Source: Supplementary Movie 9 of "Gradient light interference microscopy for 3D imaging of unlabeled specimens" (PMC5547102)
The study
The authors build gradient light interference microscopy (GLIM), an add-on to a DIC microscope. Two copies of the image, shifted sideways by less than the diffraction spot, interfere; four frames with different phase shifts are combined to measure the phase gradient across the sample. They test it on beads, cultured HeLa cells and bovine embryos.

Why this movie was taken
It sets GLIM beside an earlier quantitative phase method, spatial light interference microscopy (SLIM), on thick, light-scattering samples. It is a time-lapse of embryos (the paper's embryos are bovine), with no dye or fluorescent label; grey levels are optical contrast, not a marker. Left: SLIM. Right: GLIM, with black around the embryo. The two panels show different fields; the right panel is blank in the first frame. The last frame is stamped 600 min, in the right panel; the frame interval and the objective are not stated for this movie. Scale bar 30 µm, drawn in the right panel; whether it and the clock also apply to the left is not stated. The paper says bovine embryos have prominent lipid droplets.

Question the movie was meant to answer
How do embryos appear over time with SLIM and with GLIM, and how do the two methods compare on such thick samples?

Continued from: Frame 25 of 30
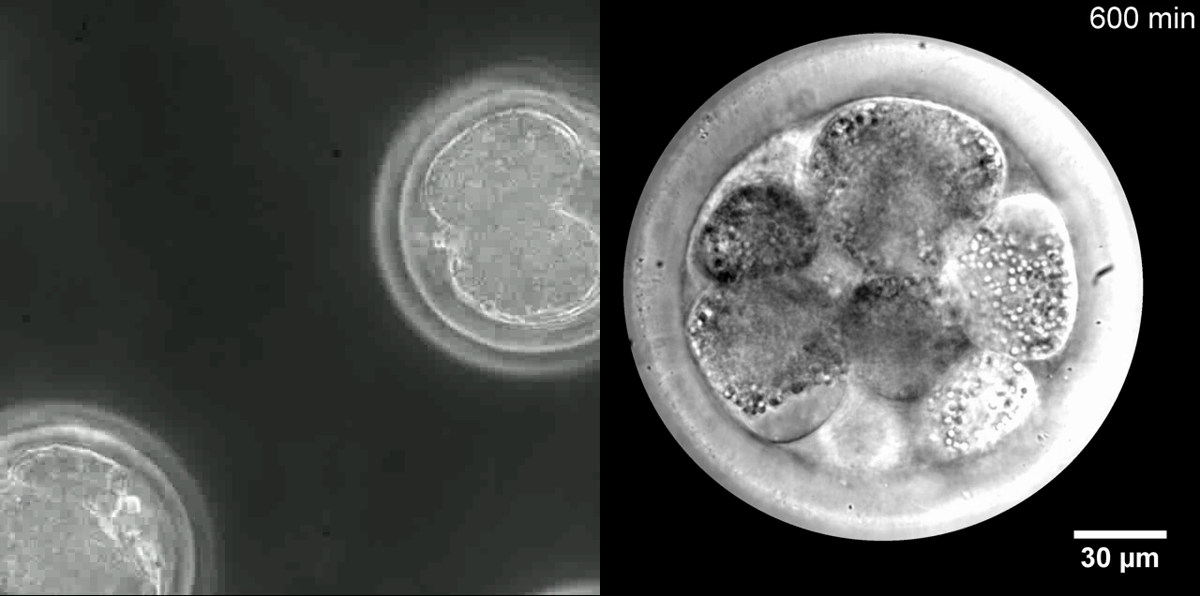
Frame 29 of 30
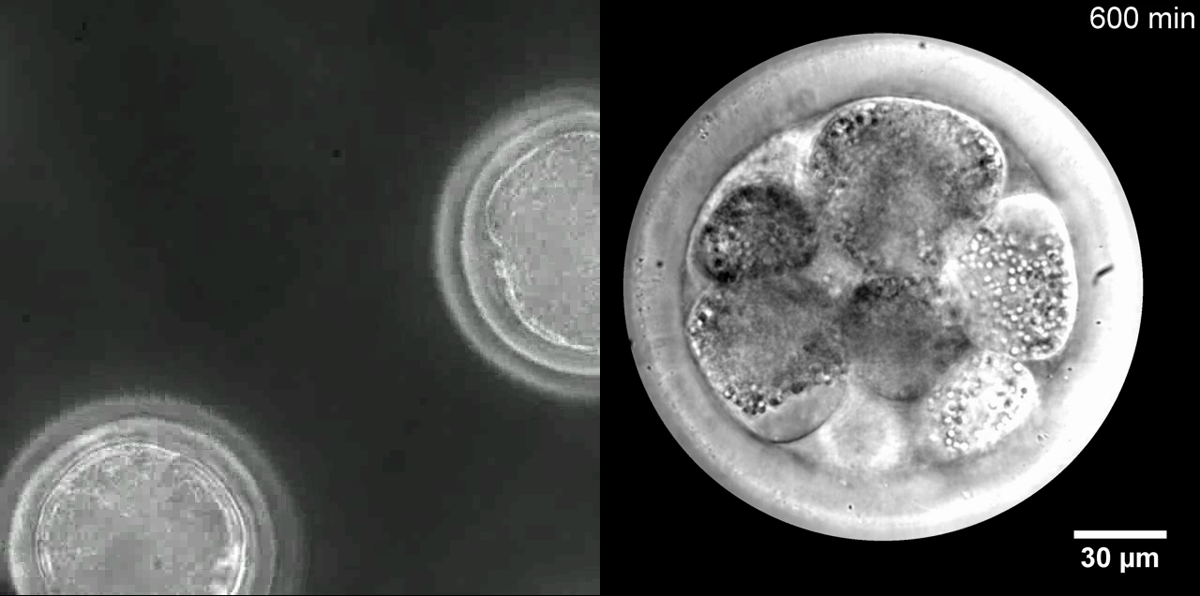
The SLIM neighbour regains an almost smooth, round outline, which a completed cleavage would not do because separated blastomeres do not normally re-fuse. Its lobes and cleft give way to nested curved margins just inside the edge, and the bright bodies end up low along one side, all while the embryo drifts further into view. The simplest reading is that the embryo is rolling, so one blastomere now lies over another and hides the cleft. A furrow that started and relaxed, or transient blebbing, could also restore a round outline, but neither would readily explain the nested margins. If this is the same embryo as at the start, the smooth outline seen then could have been a cleaved embryo viewed end-on, because it hardly turned in those frames. A cleavage during the sudden move before its lobes appeared would look the same now, so its starting stage stays open.

The central embryo's notch becomes shallower and its furrow body loses definition as it drifts mostly out of the field, consistent with a roll or focus change rather than loss of a cell boundary.

The GLIM record is held at 600 min, so it adds nothing about slow cycling versus arrest.

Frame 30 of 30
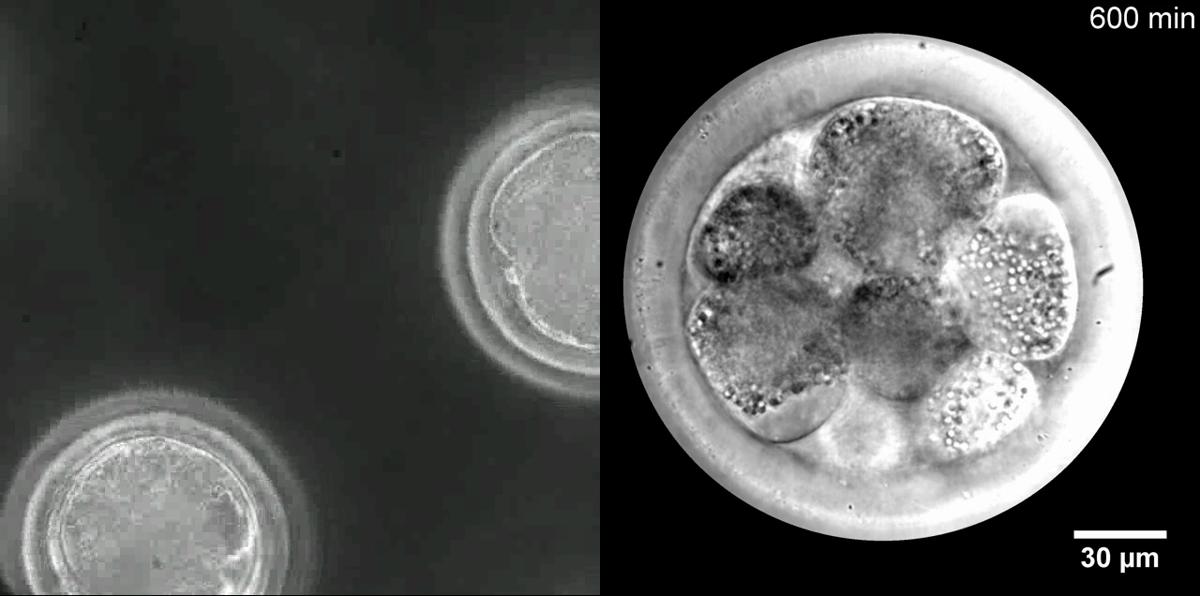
The SLIM embryos are still turning passively and show no sign of dividing. In the former central embryo, the notch sharpens again and the small bright body sits at its mouth, so the cell boundary I saw fade last time was never lost and had only turned or slipped out of focus. In its neighbour, a short curved margin reappears inside the smooth edge and leads down to a bright patch at the periphery, while the doubled rim on that side merges into one. Blastomeres sliding over one another in projection would do this as the embryo turns and drifts inward with its zona. That supports an embryo that is cleaved by now, though fragmentation remains possible and cell number cannot be counted.

The GLIM record is still held at 600 min. Over its ten hours, the blastomeres stirred their droplets without visible cleavage or compaction. A long cycle near genome activation would explain that, but so would arrest, and only later development could separate them.

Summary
Cleavage partitions the egg's cytoplasm, with its maternal lipid droplets, into blastomeres held inside the zona pellucida. The GLIM embryo, with about eight unequal cell profiles and probably at the 8-cell stage or partway to 16, showed no furrow, compaction or lasting change in cell contacts from 0 to 600 min. Its cytoplasm stayed mobile. By 125 min, droplets in one peripheral blastomere had drawn back behind a clear cortical crescent about 10 µm deep, which kept enlarging to about 475-500 min and shrank only slightly by 600 min. In the most droplet-rich cell, droplets pressed into one end by 225 min, then swung to the other, mostly between 300 and 325 min; the vacated end became a clear cap that was larger at 600 min than at 350 min. A body about 4 µm wide, probably a cytoplasmic fragment, was visible in the perivitelline space from 425 to 575 min. Local cytoskeletal transport probably moves the droplets, though focus changes could contribute.

The SLIM embryos, for which no reliable clock is given, drifted and turned; the central one rotated by about 50° between frames 3 and 20. It was already cleaved, with at least three blastomeres. Its neighbour looked uncleaved until it jumped about 0.6 of its diameter between frames 20 and 21, then alternated between lobed and smooth. It is probably multicellular by then, but whether it was cleaved from the start, divided around that jump, fragmented or was replaced by another embryo remains open.

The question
The movie answers partly. SLIM shows furrows and cell margins well at embryo edges (frames 1, 7, 19), but the interior stays densely granular, zona and cell rims carry bright halos, and overlapping blastomeres appear only as faint arcs. Cell number therefore stayed uncertain. GLIM separates several blastomeres, their contacts and individual droplets, and lets redistribution be followed for ten hours (frames 7, 15, 19, 24), although deeper cells remain pale or blurred and no nucleus is certain. GLIM thus looks more informative inside thick embryos. However, the embryos differ in identity and probably stage, and objectives and focus are not matched. The same GLIM series appears in the paper's Supplementary Movie 4, described as digitally aligned to remove drift, so its steadiness against the moving SLIM embryos is not a difference between methods. No quantitative advantage can be claimed.

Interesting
First, droplets avoid a persistent, growing crescent in one blastomere (frames 7-30) and a growing cap in another. An actin-rich cortex might exclude large organelles. In the paper's week-long GLIM movie of another embryo, a blastomere cleared a similar zone around day 4, after its visible cells had stopped cleaving and shortly before the embryo darkened, so clear zones could instead mark failing cells. I am fairly confident of the clear zones, much less of the cause. Live actin and lipid labelling, with actin or microtubule inhibitors, would test it; tilting the dish would test buoyancy.

Second, visible droplets differ strongly between blastomeres, from sparse to packed. Cleavage may have shared the store unequally, or cells may localise droplets differently. Confidence is low because depth and optical contrast also vary. Lipid-dye z-stacks and lineage tracing from the zygote would decide.

Third, no blastomere visibly divides for ten hours while droplets keep moving. In other work the second and third bovine cycles last about 8-9 h, but nearly all embryos that form blastocysts then pause, for about 41 h in the fourth cycle or 33 h in the fifth (PMC3348877). That lag phase would explain the record; so would arrest with living cytoplasm. I am confident for the visible cells only. Longer imaging, a chromatin marker, nascent RNA labelling and unimaged sibling controls would separate these and reveal any imaging stress.

